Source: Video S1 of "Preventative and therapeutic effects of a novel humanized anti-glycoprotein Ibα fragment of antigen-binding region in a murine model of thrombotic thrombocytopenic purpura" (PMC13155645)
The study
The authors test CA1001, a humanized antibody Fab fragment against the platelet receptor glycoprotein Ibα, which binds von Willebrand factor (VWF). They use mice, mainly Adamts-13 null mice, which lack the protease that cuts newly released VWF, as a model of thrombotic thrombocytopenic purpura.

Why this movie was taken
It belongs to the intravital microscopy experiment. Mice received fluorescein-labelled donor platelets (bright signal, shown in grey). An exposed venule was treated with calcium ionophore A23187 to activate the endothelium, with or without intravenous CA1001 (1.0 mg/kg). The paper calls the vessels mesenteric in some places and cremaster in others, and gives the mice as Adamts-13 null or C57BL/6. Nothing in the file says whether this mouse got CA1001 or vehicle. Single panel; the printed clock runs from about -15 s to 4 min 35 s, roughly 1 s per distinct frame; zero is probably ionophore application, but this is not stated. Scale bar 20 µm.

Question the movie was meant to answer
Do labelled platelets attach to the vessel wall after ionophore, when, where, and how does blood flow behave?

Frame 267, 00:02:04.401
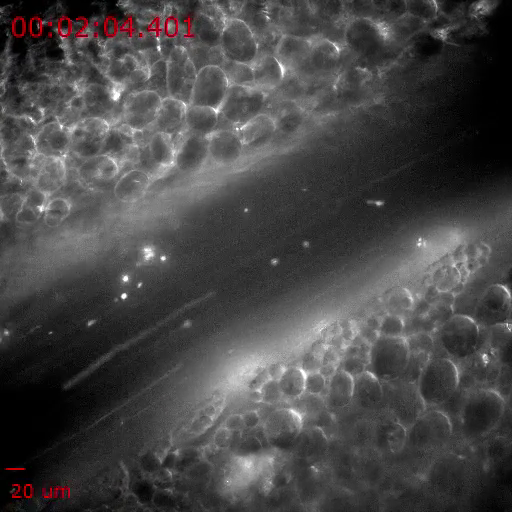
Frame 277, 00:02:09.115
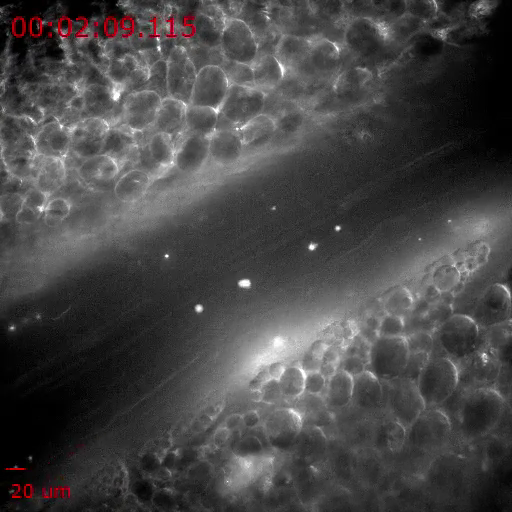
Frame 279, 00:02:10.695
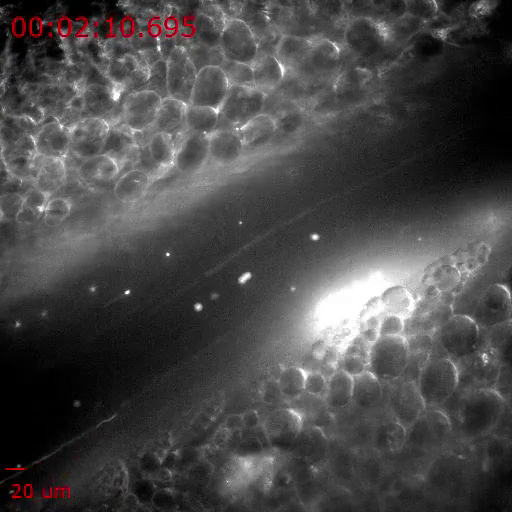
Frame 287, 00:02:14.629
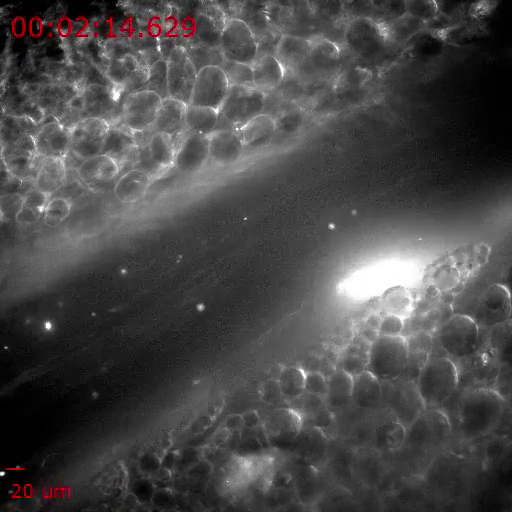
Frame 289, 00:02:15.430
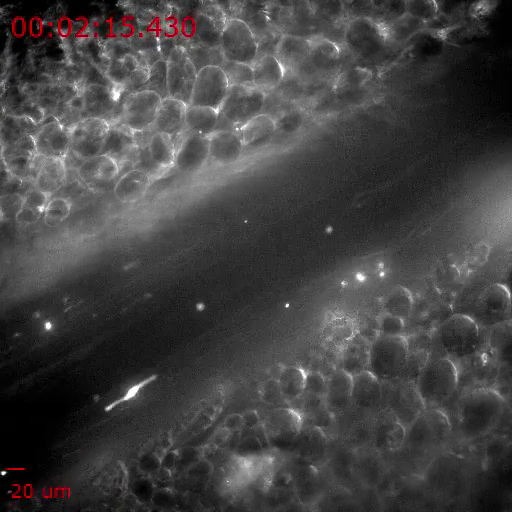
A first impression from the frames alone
Large masses stick, stretch, slip and then disappear within one view. The first bright mass lodges at about 3-5 µm/s, jumps 70-85 µm in 0.8 s, brakes to about 8 µm/s and is gone from its site 0.8 s later. The second lengthens from about 70 to 130 µm with its rear lagging, the rear then jumps, and the mass vanishes. Known VWF-platelet bonds break and re-form under shear, and shared loads can fail in a cascade, so a viscoelastic, VWF-linked clump with rear tethers is plausible. Saturated glare and focus could imitate the stretching, but are less likely to explain the sudden losses.

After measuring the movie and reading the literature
Large platelet clumps creep and break away
In one drug-treated mouse vein two large platelet clumps crept along the wall, lurched forward and were gone within a second; in the untreated control movie creeping clumps with sudden losses were common (28 of 52 tracked), but the full creep, jump, brake and loss sequence was rare (1 of 52).

The strongest limits come first. The full sequence of creep, slip, brake and abrupt loss passes a strict filter in 0 of 2 main tracks, 1 of 52 control tracks and, at a lower threshold, 0 of 14 and 2 of 87. VWF, flow and force were not measured, so the mechanism is untested.

What is seen is simpler. In this venule, which Fig. 3A identifies as CA1001-treated, two large platelet masses move downstream along the lower wall and are then lost. The first is a dim glow behind fat, advancing at about 4-6 µm/s. Between two images its rear moves 69-81 µm and it brightens to saturation; it could therefore be a second object, though the old glow goes in the same interval. It then slides at 8-9 µm/s without lengthening. It does not vanish: a remainder is at the downstream edge in the next image, and a few platelets stay briefly where it had been.

The second mass creeps at about 3-5 µm/s, its front runs ahead while the rear lags, and its apparent length rises from about 67 to 153 µm at one brightness level, or from about 85 to 137 µm at half maximum. The rear then jumps 51 µm, and the mass is gone in the next image. Saturation, and emergence from behind fat, make the true stretch uncertain.

Static tissue and sharpness exclude a focus or stage step at the jump and first loss. A 2 µm wall movement accompanies the second loss, too small to hide the mass; whether cause or effect is unknown.

In the control movie creep and loss are common. Of 52 completed bright tracks, 50 moved downstream, 28 were lost abruptly inside the view and 12 made an area-conserving slip; 20 did not end abruptly. Losses are no more clustered in time than chance (p = 0.39), giving no support to shared flow surges, although local ones remain possible. My earlier control example proved to involve merging clumps.

The best reading is that weakly attached platelet-rich clumps creep along the wall and embolize. The paper already counts emboli larger than 20 µm and states that such thrombi dislodge. The nearest opened work, PMC7488753, shows aggregates of several hundred µm rolling, with stretching strings that detach, in flow channels. What is left as new is small: in vivo creep speeds and the edge record of two masses from one treated vessel. No claim is made beyond these two movies.

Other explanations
1. Rigid clump sliding from behind fat into clearer view, so that mass 2 only seems to lengthen (about 0.4 for the stretch). For: flux doubles, fat lies in front, pattern absent at threshold 200. Against: rear lags for six intervals and then jumps 51 px.
2. Mass 1 before and after its jump are two objects (about 0.25). For: abrupt brightening. Against: old glow goes in the same interval.
3. Focus or stage step (under 0.05): not seen at the jump or first loss. A 2 px tissue shift accompanies the second loss; cause or consequence unknown.
4. Flow surges release clumps together (about 0.2). Test run: losses per interval are no more clustered than independent losses would be (control variance 0.452 against 0.440 expected, p = 0.39; main 0.178 against 0.164, p = 0.61; similar at threshold 140). This gives no support, but local or small surges remain possible.
5. Break-up in place (about 0.05 mass 1, about 0.1 mass 2): no fragment cloud, but mass 2 leaves no residue downstream either.

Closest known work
PMC7488753 (passages opened), nearest: VWF-platelet aggregates up to several hundred µm roll along a channel surface under whole-blood flow; strings stretch and some detach. Same: large wall-travelling clumps, stretching, detachment. Differs: in vitro, high shear, rolling. Left as new: only the measured in vivo creep speeds (about 3-9 µm/s) and the edge record of two masses.
PMC12687593 (abstract and a few passages): simulated aggregates lift off the wall after reaching a certain size.
PMC4522708 (passages opened): VWF strands detach and embolize in engineered vessels; GPIbα blockade nearly stops platelet adhesion.
PMC13155645 (source, opened): counts emboli in this experiment.
Earlier Adamts-13 null venule studies are recalled only; the searches did not return them.

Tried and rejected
- Focus or stage step at the jump and first loss: rejected.
- Repeated frames as stalls: rejected; distinct frames only.
- Brightening alone as the cause of edge motion: rejected as sole cause; the rear also advances.
- Synchronous losses from flow surges: tested, no clustering.
- My first statement that control clumps did 'the same many times': withdrawn for the full sequence (1 of 52, 2 of 87), kept for creep and abrupt loss.
- My control example at frames 422-423: withdrawn, the clumps merge.
- Exact stretch ratio: not recoverable from saturated video.
- Wall movement as a release signature: left open; similar shifts occur at other frames.

